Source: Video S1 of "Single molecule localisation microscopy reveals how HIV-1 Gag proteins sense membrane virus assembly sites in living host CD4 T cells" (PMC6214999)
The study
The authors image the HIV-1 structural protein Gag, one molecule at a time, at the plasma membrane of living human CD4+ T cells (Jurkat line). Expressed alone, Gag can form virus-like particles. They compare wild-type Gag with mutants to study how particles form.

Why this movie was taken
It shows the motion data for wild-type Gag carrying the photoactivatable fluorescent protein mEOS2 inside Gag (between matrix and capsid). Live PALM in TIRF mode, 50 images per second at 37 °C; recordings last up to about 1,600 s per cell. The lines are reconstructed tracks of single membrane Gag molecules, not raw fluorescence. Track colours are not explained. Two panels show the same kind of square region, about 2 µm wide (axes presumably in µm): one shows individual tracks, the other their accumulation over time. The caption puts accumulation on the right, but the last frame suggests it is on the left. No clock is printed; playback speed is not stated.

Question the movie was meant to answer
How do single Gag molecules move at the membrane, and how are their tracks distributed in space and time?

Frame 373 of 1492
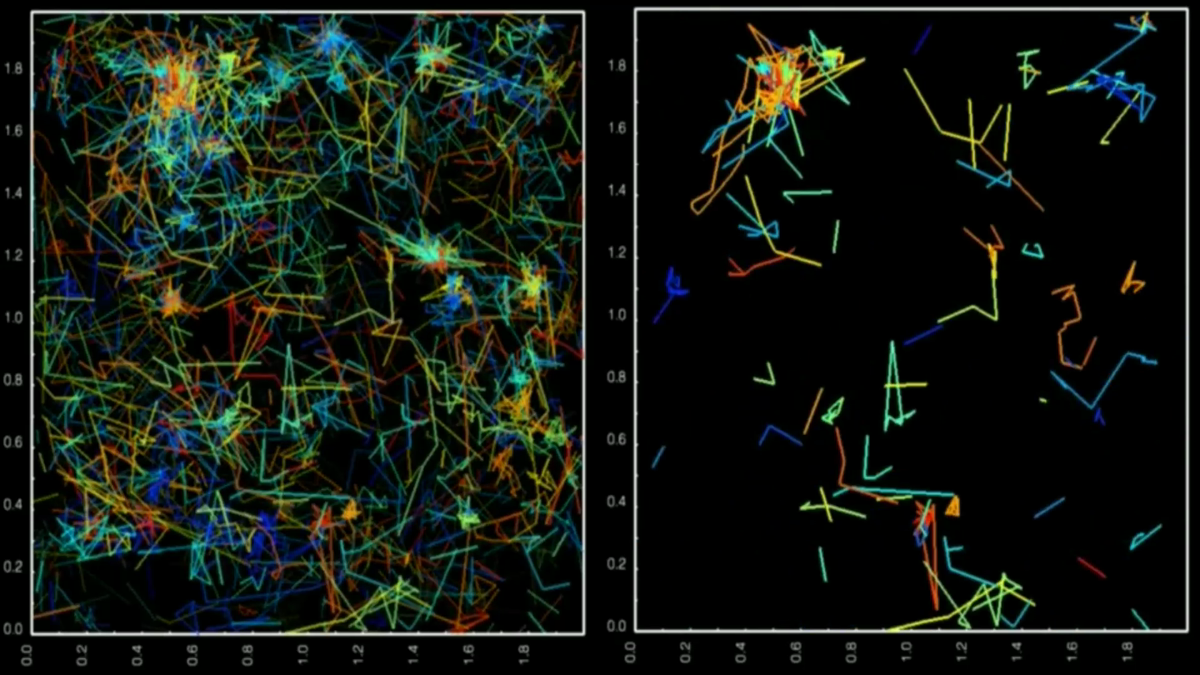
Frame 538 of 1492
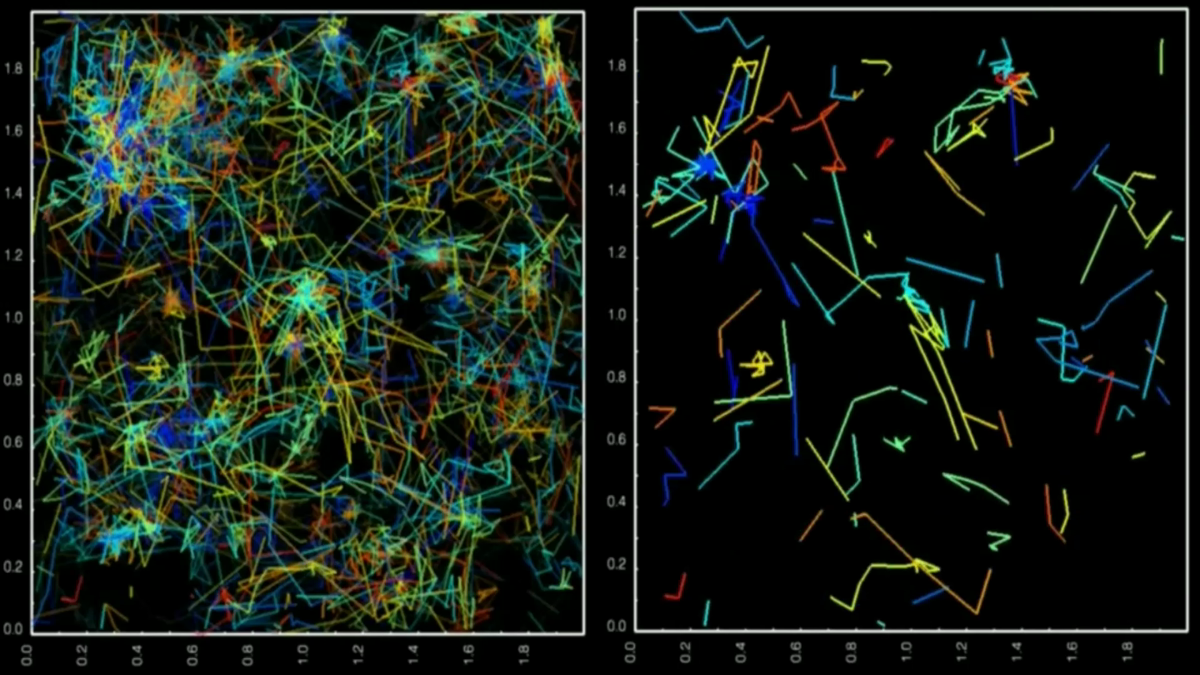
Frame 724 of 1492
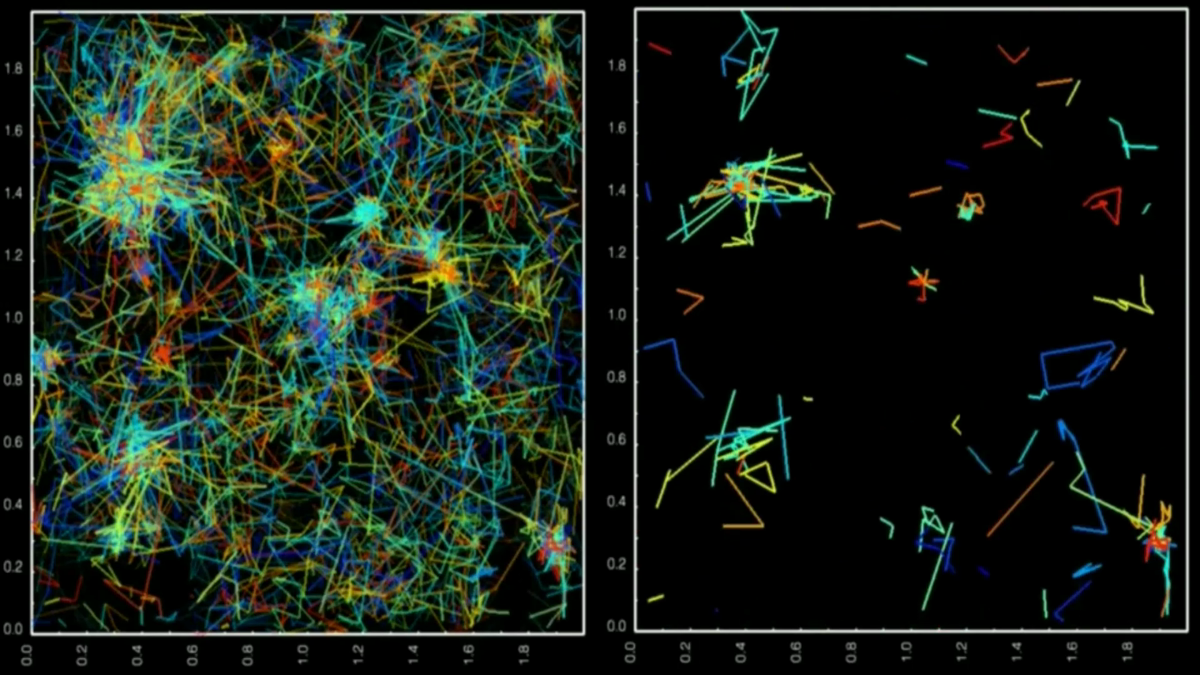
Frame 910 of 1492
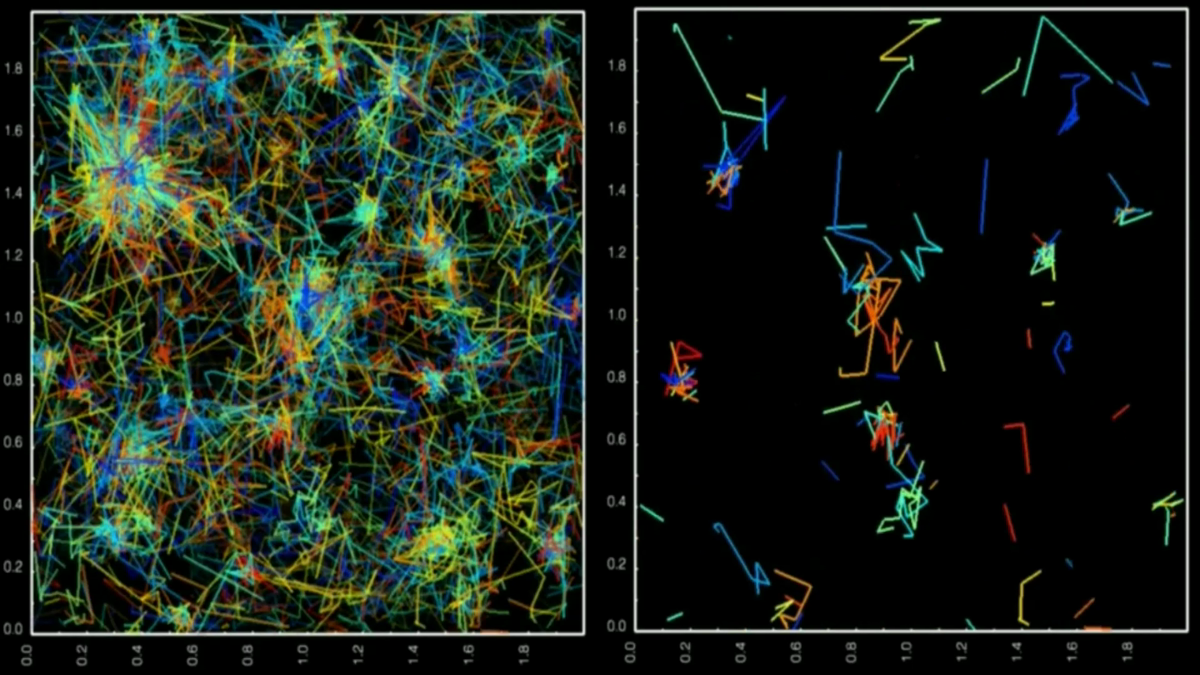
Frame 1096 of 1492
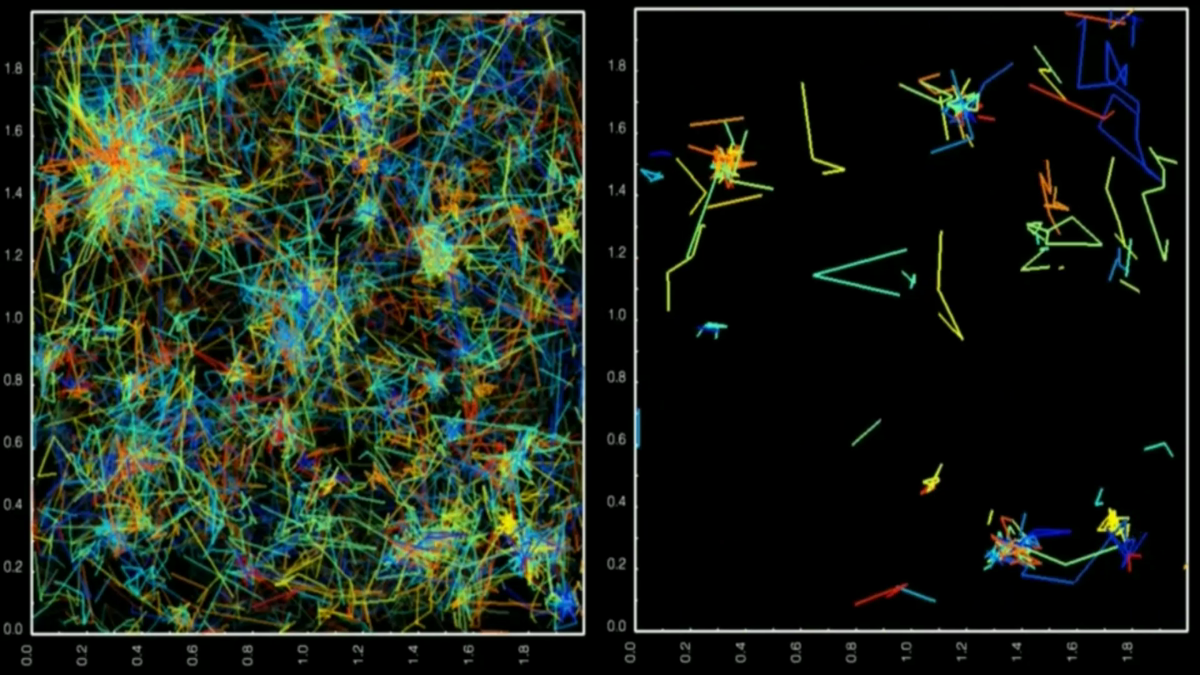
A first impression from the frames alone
The capture zone wanders by a few tenths of a micrometre, then locks in place. In the frames, a broad tangle at 373 gives way to dense capture further left (426-468), then lower (538-596), then back up (638), after which the focus stays within about 0.1 µm. Its width also shrinks as it settles. Inference: Gag may first be held in a loose, mobile platform (lipid, RNA or oligomer) that becomes anchored once a lattice nucleates, which would be a visible transition from confinement to assembly. Several neighbouring nucleation attempts with one survivor would look similar.

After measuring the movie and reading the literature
Shifting Gag hotspots precede one fixed assembly site
In one recorded event, Gag on a T-cell membrane gathers for several minutes in hotspots that shift by a few tenths of a micrometre before one position is used again and again; whether these are separate sites or one moving platform could not be decided.

This rests on one event in one cell. No second wild-type event, raw localisations, RNA or lipid label could be tested, so the mechanism is open.

The movie shows Gag tracks in a two-micrometre square of T-cell membrane. Each track stays on screen for about 20 frames, so I compared non-overlapping windows and counted only newly drawn tracks.

The first reader is right that the upper-left capture point shifts and then settles. In 9 of 14 windows between frames 340 and 640 a strong focus is found there, at positions from (0.53,1.76) to (0.38,1.35) µm, median deviation 0.20 µm. In 25 of 33 windows from 640 to 1320 it lies close to one position, 95% of these within 0.085 µm. Drift is an unlikely cause of the early shifts: a neighbour near (1.0,1.1) keeps its place from 493 to 577, then moves opposite to the focus in y, and the paper states fiducial correction. A later shift of 0.07 µm near 945 is not followed by the one neighbour with data, though slow common motion exists in the Δp6 movie.

The focus does not measurably narrow: half-ink radius 0.11 against 0.09 µm, p=0.064, and 0.10 without the first broad tangle.

Whether one object moves or several sites take turns is undecided. For several sites: the kymograph shows blobs with gaps and a jump back up near 600-620, and two knots share a window at 541 and 625. Against: automatic peaks find two foci in only 1 of 14 or 2 of 14 early windows, and foci recur within 0.25 µm in 10/13 or 12/14 cases at the looser threshold, as one moving object would. What clearly changes is reuse of the same position within 0.1 µm: 2/10 or 3/12 early, 19/27 or 16/28 late. The patch already has four to six times more foci than elsewhere from frame 340, close to its later rate. I favour several brief hotspots at about 55%, over one anchoring platform at about 28%.

The paper does not describe this in the passages I read, but shows it: Video S2 maps a broad patch that condenses, and Fig. S4 has an elongated early patch for wild type. Its analysis pins the centre to the total-density maximum. Anchoring before nucleation and sporadic Gag intermediates without viral RNA are in print. What is left as new is one followed case.

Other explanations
1. One loose, mobile platform that becomes anchored (first reader): about 28%. For: one focus in most windows, ordered descent over 430-598, later fixed position; Video S2 patch condensing, though its 240 s windows would smear separate spots together. Against: gaps, the jump back up near 600-620, two knots at 541 and 625. No width decrease was shown.

2. Drift or cell motion: under 5% for the early jumps. Fiducial correction is stated. Neighbour at (0.99,1.10) at 493 and (1.0,1.1) at 577 while the focus goes from (0.31,1.61) at 472 to (0.28,1.39). From 577 to 640 that neighbour goes down to (1.05,1.03) while the focus goes up. This rests on one neighbour, which is not fixed later. Slow common motion of 0.17-0.19 µm does appear in the Δp6 movie. For the 0.07 µm shift at 945 the one neighbour with data does not follow: (1.49,1.22) at 913, (1.47,1.23) at 1039, so drift is not supported there but not excluded.

3. Blinking or linking artefact behind much of the early pattern: about 10%. The paper calls the tracks 'only for illustration'. Against: several track colours per knot; the diffusion map, made without these tracks, shows the patch, though from the same localisations.

4. Membrane fold or earlier bud: a few percent, untestable.

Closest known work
Nearest opened: PMC10889351, live PALM; without genomic RNA, more sporadic Gag intermediates and more motion switching. Same: several transient sub-clusters. Left as new: following one site from shifting hotspots to a fixed focus, n=1.

PMC3386619 (opened): review; a few Gag immobilise viral RNA at the membrane and this complex nucleates assembly, so the mobile-then-anchored idea is in print. Differs: RNA label, Gag below detection then. The primary paper was not available.

PMC2766258 (opened): TIRF of single assembling clusters, slow before and about 100-fold faster at release. Differs: no hotspots resolved before growth.

PMC5495570 (abstract only): PI(4,5)P2 needed for stable Gag anchoring. PMC6357049 (opened, only references returned).

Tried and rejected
Colour-based track segmentation was too fragmented for single-track statistics, and confined-track counts showed no clear difference between upper left and lower right. Tracking the trap in Video S2 failed twice, so it is described by eye. The same method in Video S3 gave mostly smooth positions with some false jumps. Shrinking width: not supported. Drift for the late 0.07 µm shift: suggested in my first draft by the Δp6 movie, not supported by the one neighbour with data.

